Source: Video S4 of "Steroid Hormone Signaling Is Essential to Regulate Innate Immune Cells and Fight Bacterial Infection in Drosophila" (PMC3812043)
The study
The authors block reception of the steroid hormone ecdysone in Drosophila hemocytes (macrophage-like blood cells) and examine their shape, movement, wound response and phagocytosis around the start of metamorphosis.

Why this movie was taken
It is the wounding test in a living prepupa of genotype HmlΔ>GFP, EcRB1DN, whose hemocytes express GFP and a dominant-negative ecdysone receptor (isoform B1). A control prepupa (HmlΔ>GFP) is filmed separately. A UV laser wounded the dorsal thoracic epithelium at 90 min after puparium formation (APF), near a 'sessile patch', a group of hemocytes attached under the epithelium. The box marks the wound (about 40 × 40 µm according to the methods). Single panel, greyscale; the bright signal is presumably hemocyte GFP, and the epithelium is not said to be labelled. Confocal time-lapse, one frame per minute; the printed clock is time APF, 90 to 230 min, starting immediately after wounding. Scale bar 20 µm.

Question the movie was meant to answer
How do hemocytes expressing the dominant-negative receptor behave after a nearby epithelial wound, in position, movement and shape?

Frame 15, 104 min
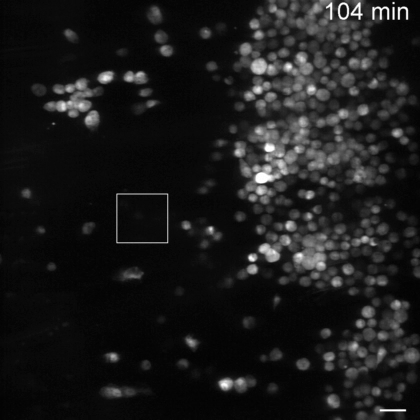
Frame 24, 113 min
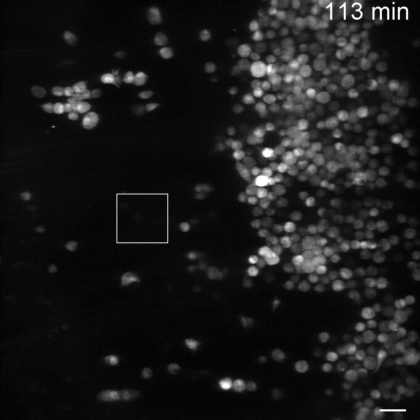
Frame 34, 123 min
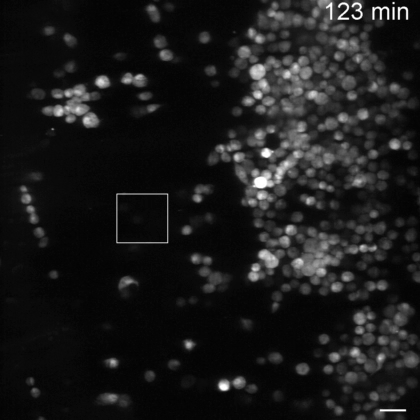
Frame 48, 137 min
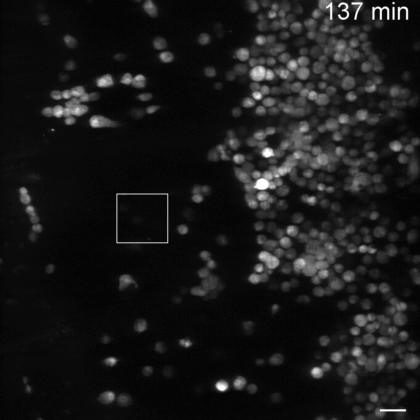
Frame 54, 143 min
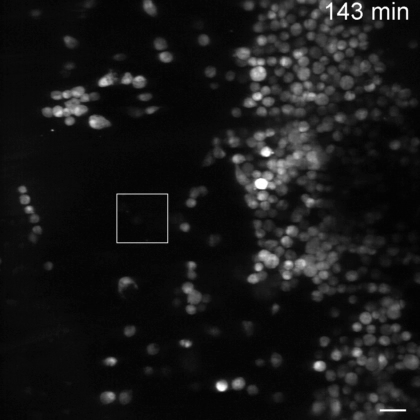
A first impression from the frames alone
A wound-adjacent hemocyte crawls away, parks at a row of cells, then returns about 80 min later. Seen: the neighbour leaves from about 101 min at roughly 2 µm/min and reaches the row by 123 min. A dim cell leaves that row from 147 min, curves back, and is well inside the wound by 182 min. Inference: it is probably one cell, so locomotion came before wound orientation. It may have been blind to the signal at first, been repelled by an early wound condition, or met a signal that appeared only later. Departure followed by return differs from simple immobility, which is the obvious expectation for a receptor block. Identity is uncertain because of two overlaps with other cells.

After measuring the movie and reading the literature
Hormone-blocked blood cell leaves, then enters, wound
In one fly prepupa whose blood cells cannot respond properly to ecdysone, one cell about 30 µm from a fresh wound crawled some 55 µm further away, waited beside other cells for about 20 minutes, then crawled back into the wound about 90 minutes after it was made, though chance wandering could also explain its arrival.

The weakest point comes first. This is one cell in one animal; no second wounded mutant movie exists, and the unwounded mutant movie shows almost only patch cells. When I randomised the cell's return leg it still entered the wound box in 10-16% of runs. So the path is real, but guidance to the wound is not established.

The first reader's path holds. The cell begins 32 µm from the wound centre, lingers about ten minutes, then crawls away, changing shape and extending processes. From 101 to 125 min it covers 48 µm at 2.4 µm/min. It parks 84-85 µm out against a line of cells, leaves from about 147 min, passes a solitary cell and is in the box by 182 min. The patch drifted only about 7 µm and nearby cells stayed put, so this is locomotion.

It is probably one cell (about 0.9). At the row a dim cell goes in and a dim cell comes out, while the bright row cell is unchanged, and an automatic linker follows it through. At the solitary cell, the resident keeps its place and size. The row itself was partly there already as dimmer cells and brightened abruptly at frame 28.

What explains it? Its heading was poor at first on return (cosine about 0.3-0.5) and close to 1 from 161 min, which tempts one to see a late signal. The counts are less kind. Of five isolated cells followed, one entered the box; a second came from about 86 to 32 µm; a large cell left early but ended no nearer than it started; two showed no lasting approach. Out-and-back candidates also appear in the unwounded control movie (6 of 121 tracks, unchecked) and the control wound movie (11 of 220), against 0 of 163 in the unwounded mutant. Repulsion fits poorly: two of three wound-side cells moved off, but both went leftward and the third did not move.

I favour a cell with residual motility, wandering and perhaps recruited late (0.7). The paper already allows for this: mutant recruitment is low but rises (Fig 4F), mutant cells are slowed rather than stopped (Fig S4), and other hemocyte migrations survive the block (Fig S3). Sampson 2013 reports dominant-negative cells that still migrate randomly. What is left as new is this single path; cause and mechanism are untested.

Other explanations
1. A cue that becomes readable only late, or sensitivity regained: 0.12. For: heading 0.84-1.0 from 161 min; two of four other hand-followed cells move nearer late. Against: one of those two ended no nearer than it started; arrival by chance 10-16%; three control cells approach from the start, though in another animal; PMC4985561 infers signal release for only about 30 min, yet shows recovery of wound response by 3 h.
2. Early repulsion by the wound: 0.08. For: 2 of 3 wound-side cells move off early; outbound gain 4.8% by chance. Against: the large cell's drift-corrected move is mostly sideways, both share a leftward direction, the third stays put, and the walker first spends about 10 min near its start.
3. Attraction to, or capture by, the row: 0.07. For: it stops on contact. Against: it set out about 16 min before the row brightened, although dimmer cells were already there.
4. Two different cells: 0.1 (cuts across the others). Brightness, area and, at overlap 1, the automatic linker argue against a swap; a dim resident hidden in the row at frame 28 is not fully excluded.
5. Drift, flow or edited frames: 0.03. Shift about 7 µm against a 55 µm outbound move.

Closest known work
- Nearest: PMC3863427 (Sampson 2013, passages opened): dominant-negative ecdysone receptors reduce hemocyte motility, 'although some hemocytes were still capable of random migration' (EcR-A W650A). Same: residual motility. Differs: isoform, no wound.
- PMC3812043 (source, opened): low, rising mutant recruitment in the same experiment; no single-cell out-and-back.
- PMC4985561 (Weavers 2016, passages opened): wild-type pupal hemocytes temporarily blind to a second wound at 90 min, responsive by 3 h; dithering between two wounds. Differs: intact receptor, first response directed to the wound.
- PMC4194352 (review, passages opened): embryonic developmental cues take priority over wounds.
- PMC6856356, PMC4661044 (search listing only): zebrafish neutrophils leave wounds after arriving; this cell left before entering.
Left as new: the path of one cell.

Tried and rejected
Against my reading or inconclusive:
- Chance tests: return into the box 16% (random direction) and 10% (reshuffled walk); not significant. Outbound 4.8%, one cell, chosen after the fact.
- Out-and-back candidates also in unwounded control S1 (6 of 121) and control S3 (11 of 220); unverified links. One control cell followed by eye went 62 to 35 to 65 µm.
- The large cell ended no nearer than it began (26 to 28 µm), so it does not support guided return; my earlier claim that two other cells turned inward within half an hour is withdrawn.
- Automatic trackers failed on the walker; a looser one followed only frames 20-65. Motile counts from a check are not used.
- Faint spots in the box failed as wound landmarks (correlation 0.2-0.5); wound position is uncertain by about 7 µm.
- Comparison with the paper's mean speeds is loose: they tracked 10 min at 1 h APF, and my path speeds include 0.4-0.6 µm/min of noise.

